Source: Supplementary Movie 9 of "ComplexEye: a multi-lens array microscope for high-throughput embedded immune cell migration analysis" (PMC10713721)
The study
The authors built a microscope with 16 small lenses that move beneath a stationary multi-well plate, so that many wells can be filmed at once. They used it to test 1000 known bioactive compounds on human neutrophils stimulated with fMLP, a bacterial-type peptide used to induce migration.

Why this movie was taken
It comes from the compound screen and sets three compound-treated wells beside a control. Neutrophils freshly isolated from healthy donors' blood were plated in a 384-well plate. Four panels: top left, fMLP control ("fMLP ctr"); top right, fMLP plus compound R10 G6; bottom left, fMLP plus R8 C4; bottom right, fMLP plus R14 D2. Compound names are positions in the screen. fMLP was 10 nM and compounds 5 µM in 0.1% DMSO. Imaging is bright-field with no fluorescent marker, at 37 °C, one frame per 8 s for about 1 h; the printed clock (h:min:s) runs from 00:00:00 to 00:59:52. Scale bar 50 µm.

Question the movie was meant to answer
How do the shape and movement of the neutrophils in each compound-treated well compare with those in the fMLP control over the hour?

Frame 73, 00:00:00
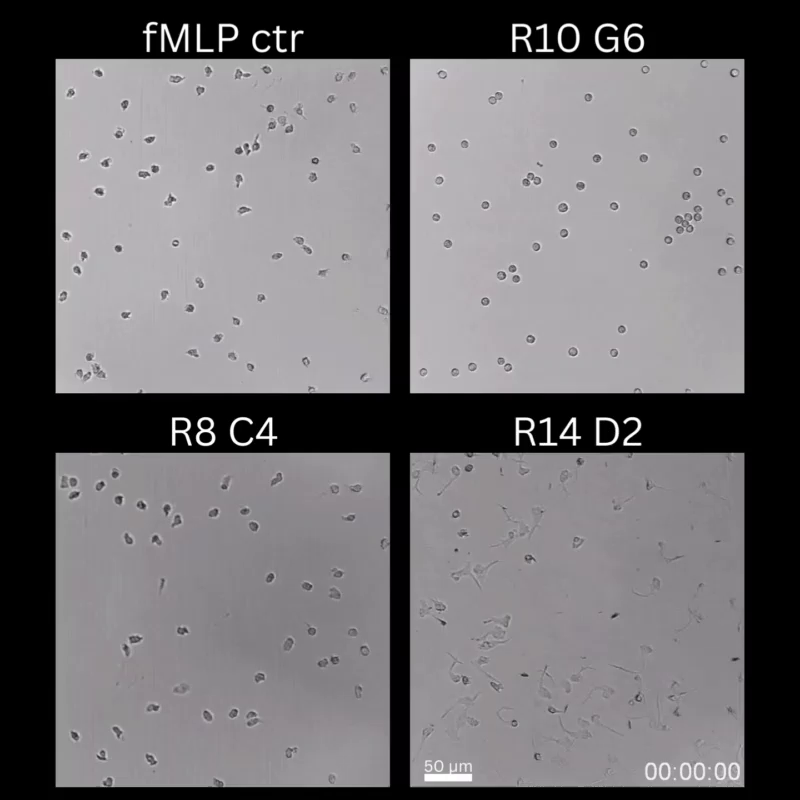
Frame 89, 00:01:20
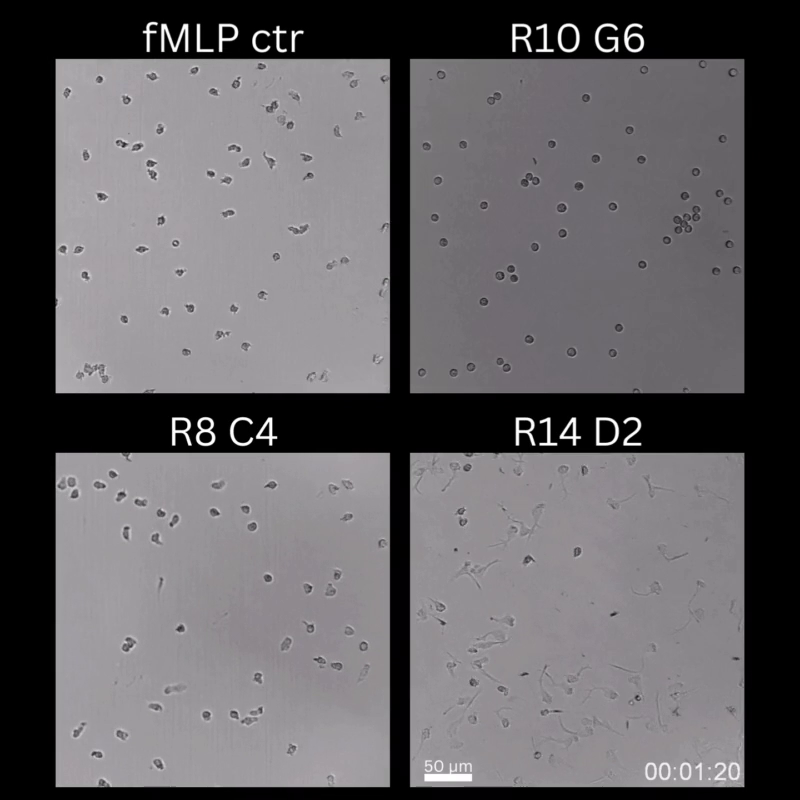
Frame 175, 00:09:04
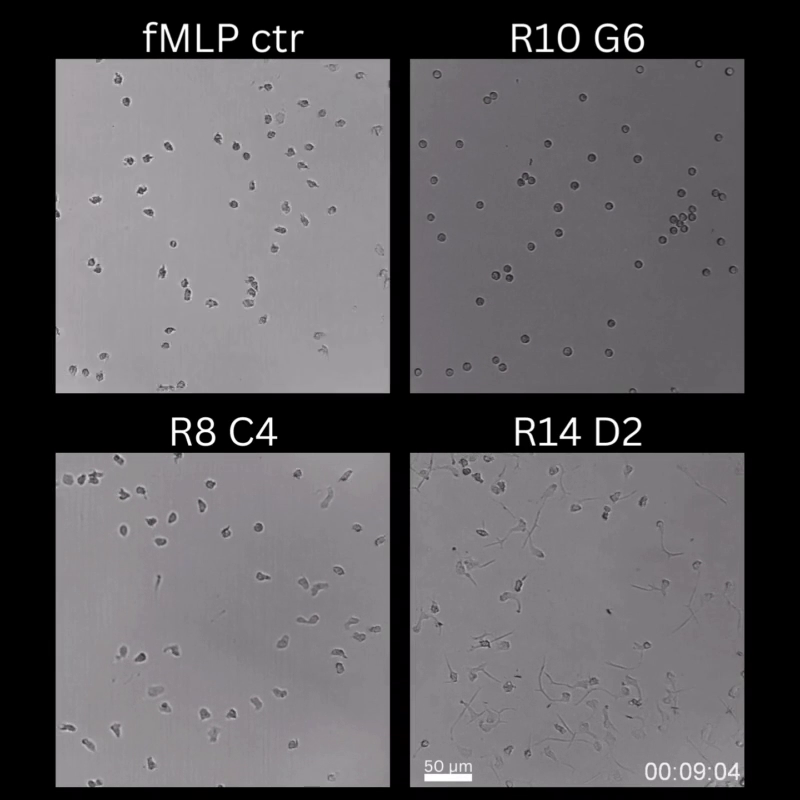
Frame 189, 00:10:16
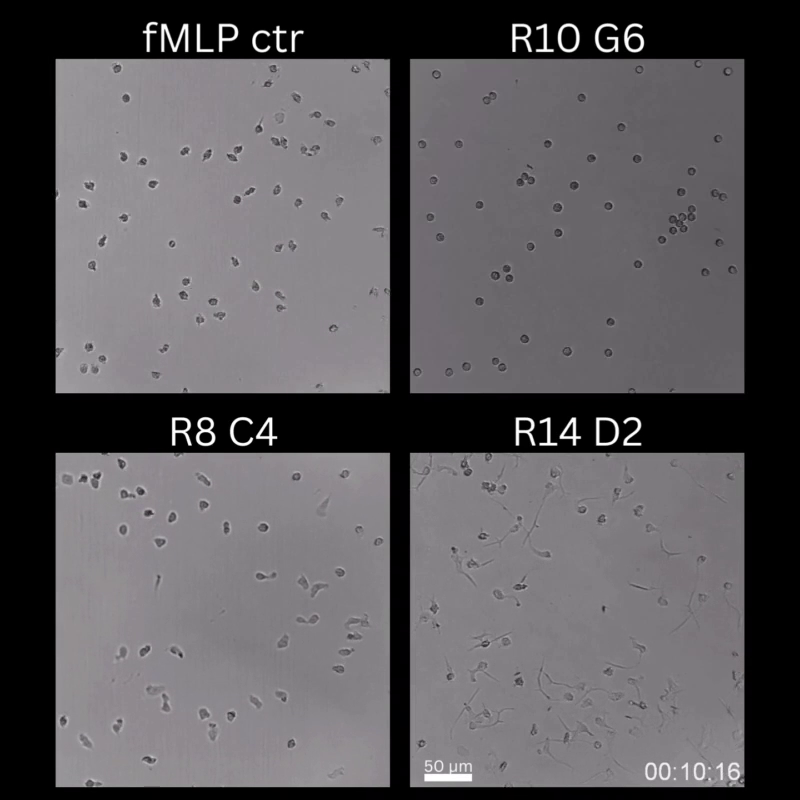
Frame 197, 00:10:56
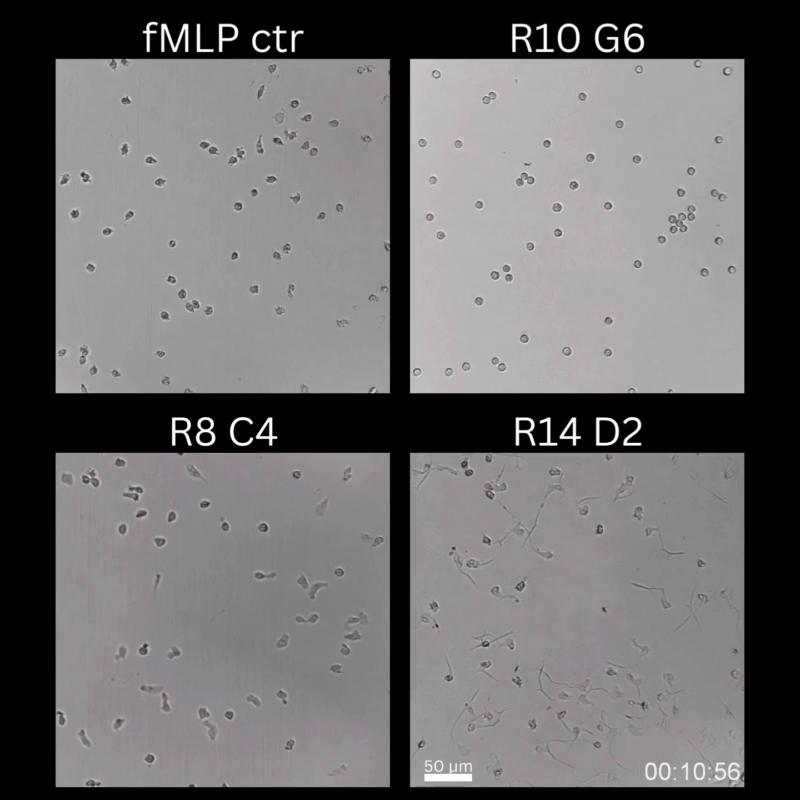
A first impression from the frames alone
A mobile minority of perfectly round R10 G6 cells travels about 30-50 µm without visible protrusions while most neighbours stay nearly fixed. The notes describe R10 G6 movement as mostly a shared drift of about 10 µm. Read approximately from the close-ups, most cells do shift only about 8-12 µm. At least five go much further. The upper-centre cell ends about 45 µm up and to the left. A lower-left cell leaves its partner by about 30 µm in the same direction. The lower-centre cell moves about 33 µm left and upward, and two right-side cells move about 35 µm left. None visibly deforms. The small rod-like debris also moves far to the left. The simplest inference is two adhesion states, firmly stuck and loosely held, with loose cells carried by slow convection. However, the lower-centre cell moves up and partly back between about 17 and 25 min, so paths are not simply parallel. Weak motility without protrusions (for example friction-driven or by tiny blebs) is therefore not excluded. If the cells are passive, the compound leaves attachment variable while blocking shape change.

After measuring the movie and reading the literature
Some drug-stilled neutrophils jiggle and drift passively
In one well where a drug stopped human neutrophils from crawling, 9 of 47 round cells still travelled 10-42 µm in an hour, but their steps look like the random jiggling of loosely held particles plus a slow push in one direction, while most neighbours stayed stuck to the plate.

No test here shows directly that these cells are passive: there are no beads, fixed cells or high-magnification views. What follows is one well, with one independent well for comparison.

The observation holds, with smaller numbers. In the R10 G6 well the neutrophils are round and do not visibly deform. After removing a shared field drift of about 10.5 µm, 31 of 47 cells moved less than 3 µm in the hour and 9 of 47 moved 10-42 µm; only three exceeded 30 µm. Diffusivities show intermediates, so two clean adhesion states are not established.

The mobile cells do not crawl like stimulated neutrophils. The test that finds persistence in 140 fMLP tracks (median step correlation 0.42) finds none in 10 of 10 mobile cells. They fluctuate independently, diffuse at 0.47-0.73 µm²/min in 9 of 10, and share a heading, up to up-left. One common drift plus diffusion fits their displacements (p = 0.105). Rod debris also went left. The reversal of the lower-centre cell is ordinary for such a walk. One cell came loose and one became fixed, so attachment may switch. In the R1 F4 well, 13 of 77 cells moved more than 10 µm with similar diffusivity, nine of them in the same sector.

Some measurements fit less well. One cell spread less than free diffusion predicts and another was borderline. Diffusivity is about half the simple wall estimate, and internal texture did not clearly scramble, although that test was inconclusive. Weak tethering would explain these; hidden active jitter is not excluded. The cause of the drift, tilt or convection, is untested.

One consequence deserves a check. The mobile cells' path speed, 3.0 µm/min, is close to the value plotted for R10 G6 (about 3, a check, by eye), and passive displacement here exceeds the paper's 8 µm movement threshold. I infer that this compound's residual speed may be largely thermal; for other hits this is untested.

A separate problem affects reuse. The panel labelled R10 G7 in Movie 8 is the same recording as R10 G6 in Movie 9 (16 of 16 sampled frames match), at a rate about 20% different. The compounds have different listed targets. Fig. 5d and speed favour R10 G6, but drug identity, and rates to within about 20%, are provisional. The pixels cannot say how the duplication arose.

The nearest opened paper, PMC4334969, already describes a Brownian subpopulation of immune cells and drift removal. This is an ordinary physical effect in a new setting, useful mainly as a caution.

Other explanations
1. Weak active motion without visible protrusions (tiny blebs, friction): about 12%. For: D below the simple estimate, texture seems to keep its orientation, slightly higher aspect ratio. Against: 10 of 10 show no persistence; one shared heading; same D under another compound. Blebs below about 1 µm are not excluded, and a non-persistent active jitter would look the same.
2. Uniform convection alone: about 3%. Against: fluctuations are independent and diffusive. A common drift remains likely as the bias term (p = 0.105 against a single drift).
3. Stage drift or identity swaps: <2%. Fixed cells define the drift; tracks are continuous.
4. Disturbance from the moving optics or vibration: about 3% as the main cause, untested; it could contribute to the bias. The paper says that the optics move under a stationary plate to avoid such artefacts.

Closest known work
PMC4334969 (opened at passages) is nearest in method and idea: T cells in mouse lymph node form two populations, one Brownian and one persistent, and immobile particles are used to remove drift. Same: drift removal and a subpopulation with Brownian statistics. Different: living tissue, T cells, 3D, no drug-rounded cells and no stuck class on plastic.
PMC10713721 (source, opened): same wells and tracks plotted; no separation of stuck and loose cells found.
PMC4320071 (opened at passages): PI3K inhibition reduces human neutrophil migration in collagen gel; the passages read do not treat passive motion.
PMC13056362 (abstract opening only): classifies Brownian, confined and directed single-particle tracks.
Brownian motion of settled particles near a wall is textbook physics. Left as new: only its measurement in one drug-rounded neutrophil well of this screen, and its match to the reported residual speed.

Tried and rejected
Texture decorrelation as a test of tumbling: inconclusive. Nearest-neighbour matching of tracks between Movies 8 and 9 agreed poorly frame by frame because the panels run at different rates; image matching with free timing resolved it. Cell 43's reversal as a sign of motility: rejected by simulation. My earlier statement that drift rates differ between cells: withdrawn, since one common drift plus diffusion fits (p = 0.105). PBS as a passive control: rejected. No correction notice found in one search.

